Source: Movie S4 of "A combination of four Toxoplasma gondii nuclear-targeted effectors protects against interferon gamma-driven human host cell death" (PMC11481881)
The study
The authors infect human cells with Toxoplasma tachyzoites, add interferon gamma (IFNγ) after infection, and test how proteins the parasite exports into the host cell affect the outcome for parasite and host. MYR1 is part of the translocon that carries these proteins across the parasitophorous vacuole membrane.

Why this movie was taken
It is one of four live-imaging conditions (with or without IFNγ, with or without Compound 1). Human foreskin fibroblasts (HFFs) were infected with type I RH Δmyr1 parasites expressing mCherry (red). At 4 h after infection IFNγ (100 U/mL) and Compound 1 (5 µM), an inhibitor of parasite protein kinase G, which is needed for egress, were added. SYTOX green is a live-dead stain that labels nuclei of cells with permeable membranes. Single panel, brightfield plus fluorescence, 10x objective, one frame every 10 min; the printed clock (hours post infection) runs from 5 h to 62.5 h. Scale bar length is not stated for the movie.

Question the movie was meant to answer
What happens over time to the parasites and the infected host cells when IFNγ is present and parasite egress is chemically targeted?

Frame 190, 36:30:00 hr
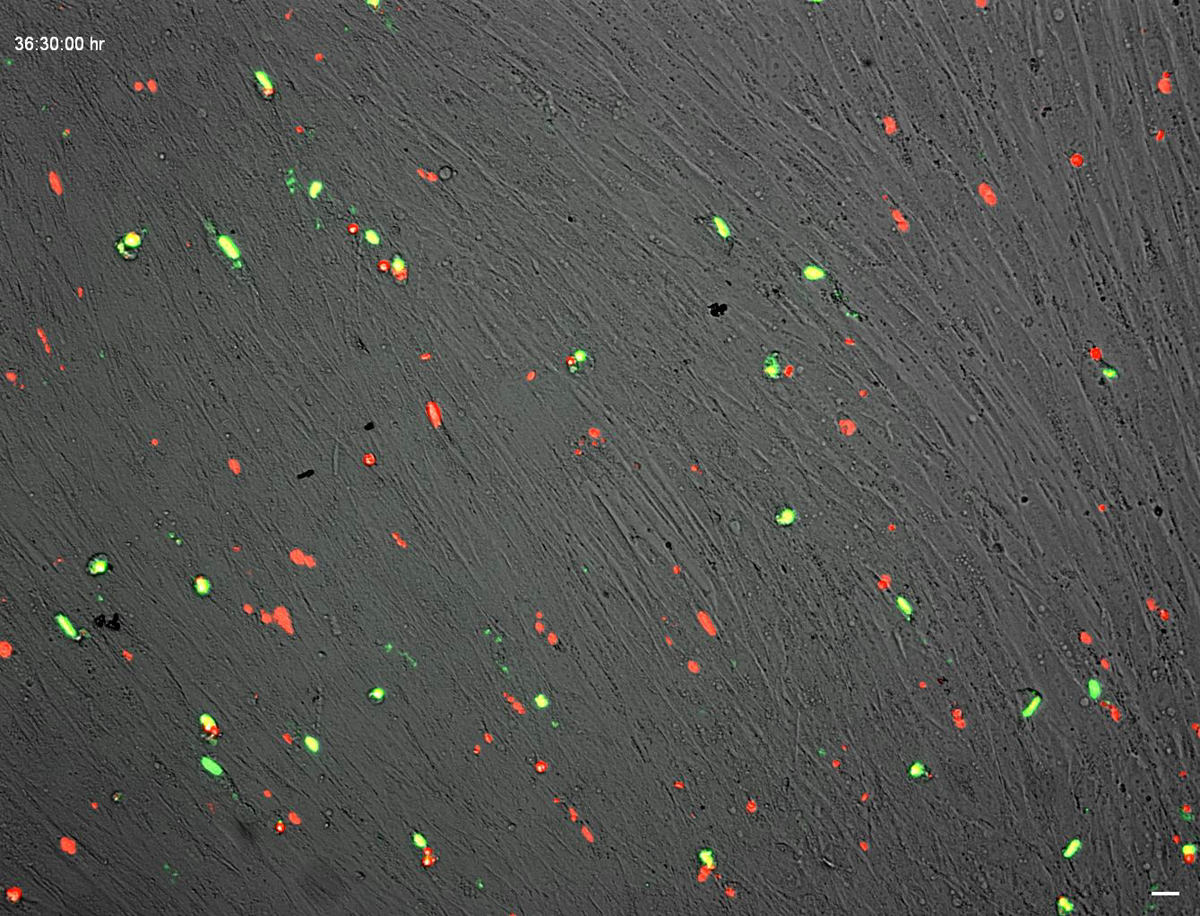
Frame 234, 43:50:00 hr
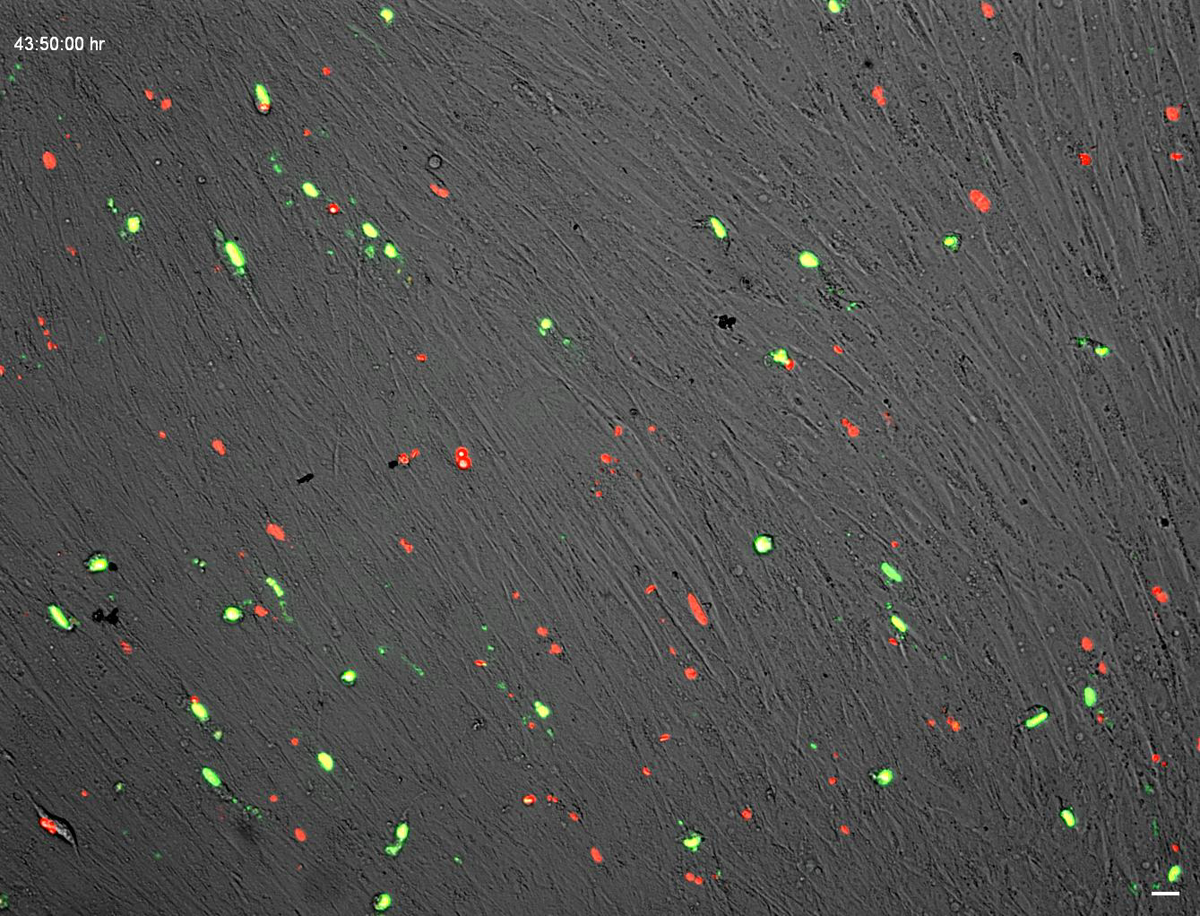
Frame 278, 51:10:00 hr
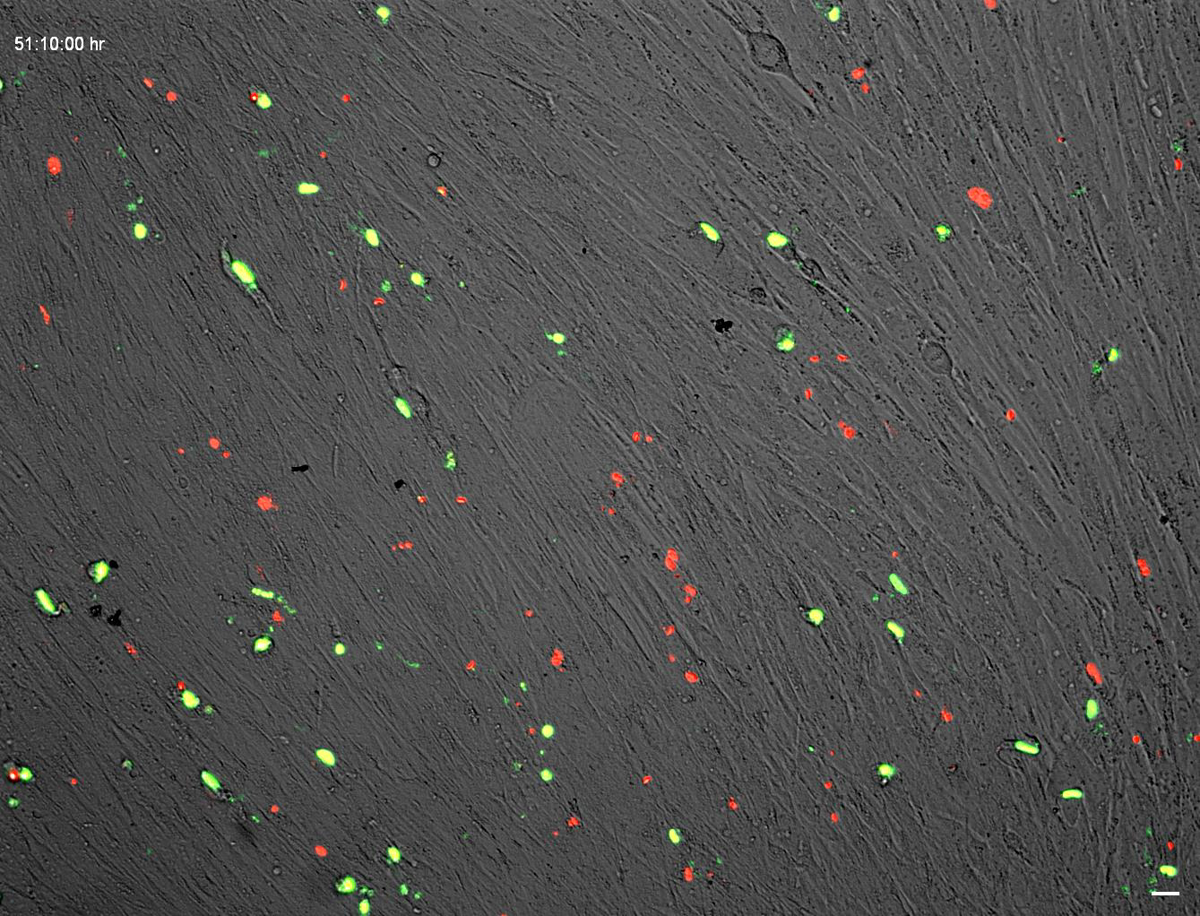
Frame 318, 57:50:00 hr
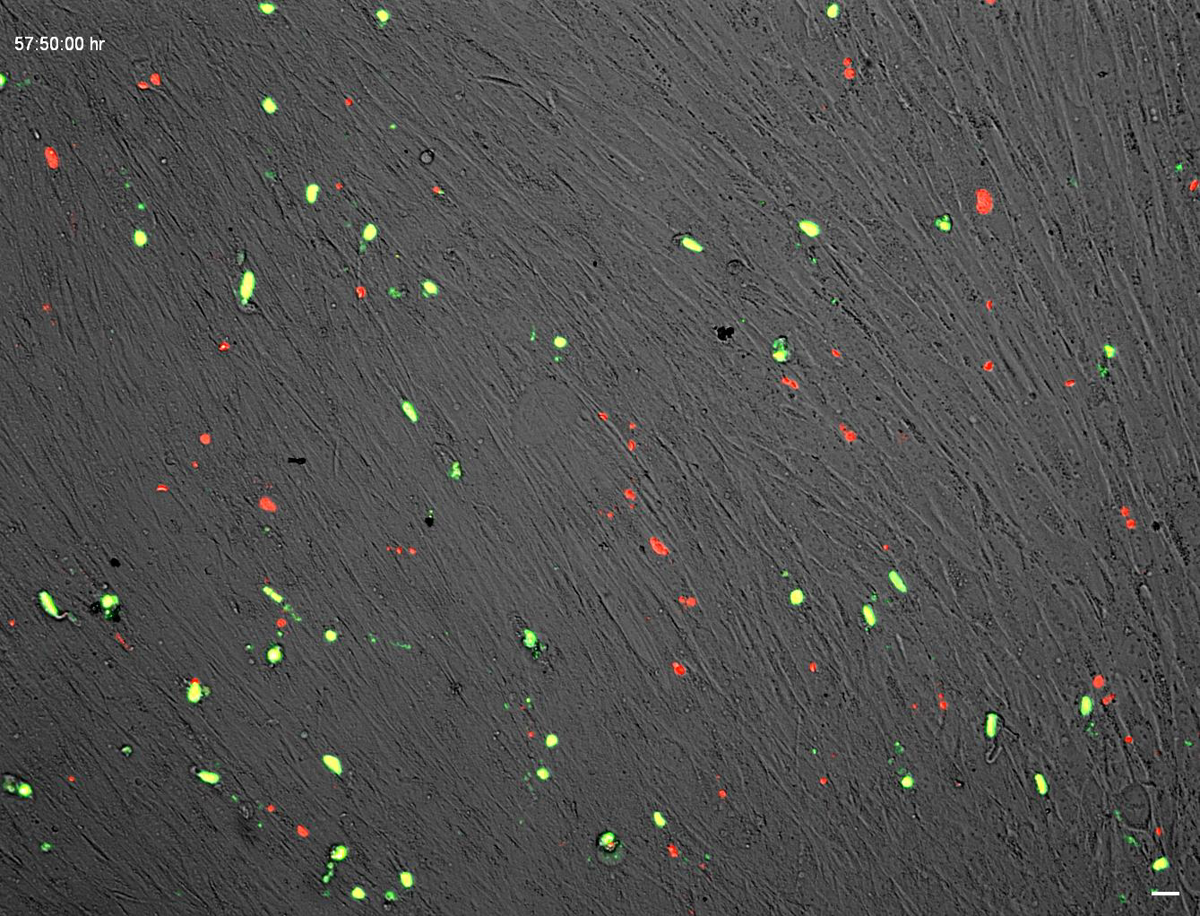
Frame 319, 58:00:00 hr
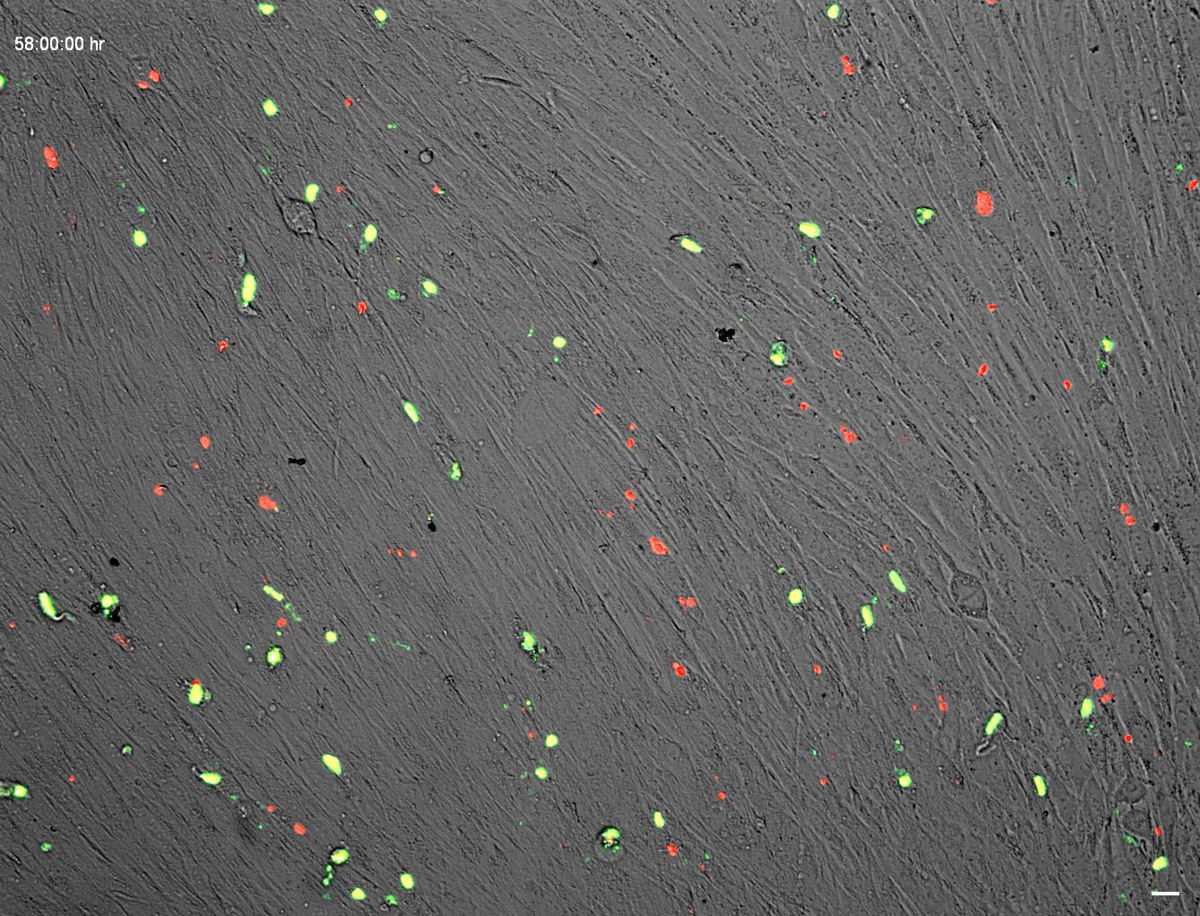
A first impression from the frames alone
Parasite mCherry fills the host cytoplasm and nucleus before the host membrane leaks. Seen (notes): diffuse mCherry spreads from 44:50, fills a host bulge and faintly the nucleus by 45:30, then vanishes in ten minutes as SYTOX enters; the remaining bodies admit SYTOX later. Soluble mCherry can reach host cytosol only if parasite and vacuole membranes have both failed. Established: IFNγ-driven vacuole rupture precedes host death in mouse cells. Inference: vacuole and parasite lysis triggers this human host's death, with no MYR1-dependent export available. It also gives a label-free readout of vacuole rupture.

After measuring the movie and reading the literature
Parasite protein fills one host cell before rupture
In one of 42 detected deaths, red protein from failing parasites filled a host-cell bulge and faintly its nucleus ten minutes before the cell took up a death dye, so this is a rare event and not the usual way these cells die.

The count first: the event occurred in 1 of 42 automatic SYTOX onsets in movie S4. It cannot explain how these hosts usually die. The tests needed for cause, a vacuole-membrane marker, an ion reporter and host knockouts, cannot be run on this movie.

What happened in that one cell is clear. Toxoplasma sits in a vacuole, so its soluble red protein reaches the host only if parasite and vacuole membranes both fail. Here a large vacuole became compact and refractile, then split in two. At frames 239-241 one body gave way to dark debris and red area fell from 315 to 234 px. At frame 244 an outlined host bulge was evenly red and the nucleus faintly so, with nuclear SYTOX barely above baseline. Over frames 244 and 245 the bulge went from 36 to -2; nuclear green rose 4, 14, 69, 111 by frame 247. The fill followed the cell outline and vanished while the bodies stayed bright, so it is not glare. A weak haze from frame 240 lies close to a bright body, so only the ten-minute lead is firm.

Several results go against the wider reading. In S4 the next largest rise was 48 px against 338. Montages show most hosts contracting and rounding, then staining beside bright vacuoles, as in Fig. 1E and S3A-S5A. The corrected measure found no comparable event in 8 onsets in S3, 40 in S2 or 40 in S1. One S3 host, without IFNγ, looked like a faint version: vacuole area fell 629 to 533 px and haze filled a bleb 20 min before SYTOX. It scored 113 px, hardly above two non-examples at 105, so it is only a possible repeat. If real, it argues against a need for IFNγ. Display clipping and the mask around bright vacuoles could hide faint releases, so the true frequency may be higher.

Seen: protein release before dye entry in one cell. Inferred: vacuole rupture. Untested: that release killed the host. Bulging and strongest red share a frame, so host osmotic failure could have burst the vacuole.

The source passages, Fig. 1 and Figs S3-S5 and S7 do not report it. The same order was filmed in IFNγ-treated mouse cells in 2009. What remains new is one human-fibroblast example with parasite-to-host flow, a rare case of a known kind.

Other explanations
1) The host fails first to ions and water, swells, and the vacuole bursts as part of that death; SYTOX at 150 nM lags. For: bulge and strongest red appear in the same frame; nuclear dye needs 2-3 frames to plateau; almost all other hosts die without red release. Against: a body was lost and weak haze appeared four frames earlier; protein was still retained at 244. About 0.4, not excluded.
2) Out-of-focus light or compression colour bleed. Against: the fill follows a brightfield outline and vanishes next frame while the bodies stay bright. About 0.03 for frame 244; about 0.25 for the 240-243 haze.
3) Parasite deterioration from age or prolonged Compound 1, not IFNγ defence. For: the faint S3 case. Against: that case is not separable by measurement. About 0.35.
4) The refractile bodies are engulfed dead material. Against: continuous history as a growing vacuole. About 0.07.
Rivals 1 and 3 can both be true.

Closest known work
Nearest: PMC2629126 (opened, keyword passages; 2009). Live imaging in IFNγ-induced mouse cells: vacuoles round up and rupture, parasites become permeable to cytosolic proteins about 20 min later, host necrosis about an hour after that. Same order. Different: mouse IRG proteins, avirulent ME49, pre-stimulated cells, host protein entering parasites. RH-infected cells there were rarely affected, and it asks for similar monitoring in human cells. What is left as new: one human fibroblast, type I Δmyr1, marker moving from parasite to host, under IFNγ added after infection plus Compound 1. PMC6600649 (opened, keyword passages): GBP1 targets vacuoles in human macrophages and is inferred to free parasite DNA for AIM2/caspase-8 death; no single-cell protein release in the passages read. PMC4786432 (opened): mGBP2 permeabilises vacuole and parasite in mouse fibroblasts. PMC6974569 (opened): mGBP7, only colocalisation passages returned.

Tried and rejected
First drift script failed, replaced. Full-size red screen gave no output; half-size version found the S4 event first but in S3 was dominated by vacuole edges and uneven tint. First onset measure crashed at an image edge in S3; corrected and run on all four movies: S4 1 of 42 above 150 px, S3 0 of 8, S2 0 of 40, S1 0 of 40. S3 onset 330 was examined as a repeat and rejected: its bleb never turns red, yet it scores 105 px. S2 onset 68 also scores 105 px; its montage looks like egress. S3 onset 338 scores 113 px, so I no longer count it as a proven repeat. S2 and S1 were limited to the first 40 onsets each. Causal tests (vacuole marker, ion reporter, knockouts, faster imaging) cannot be run here.

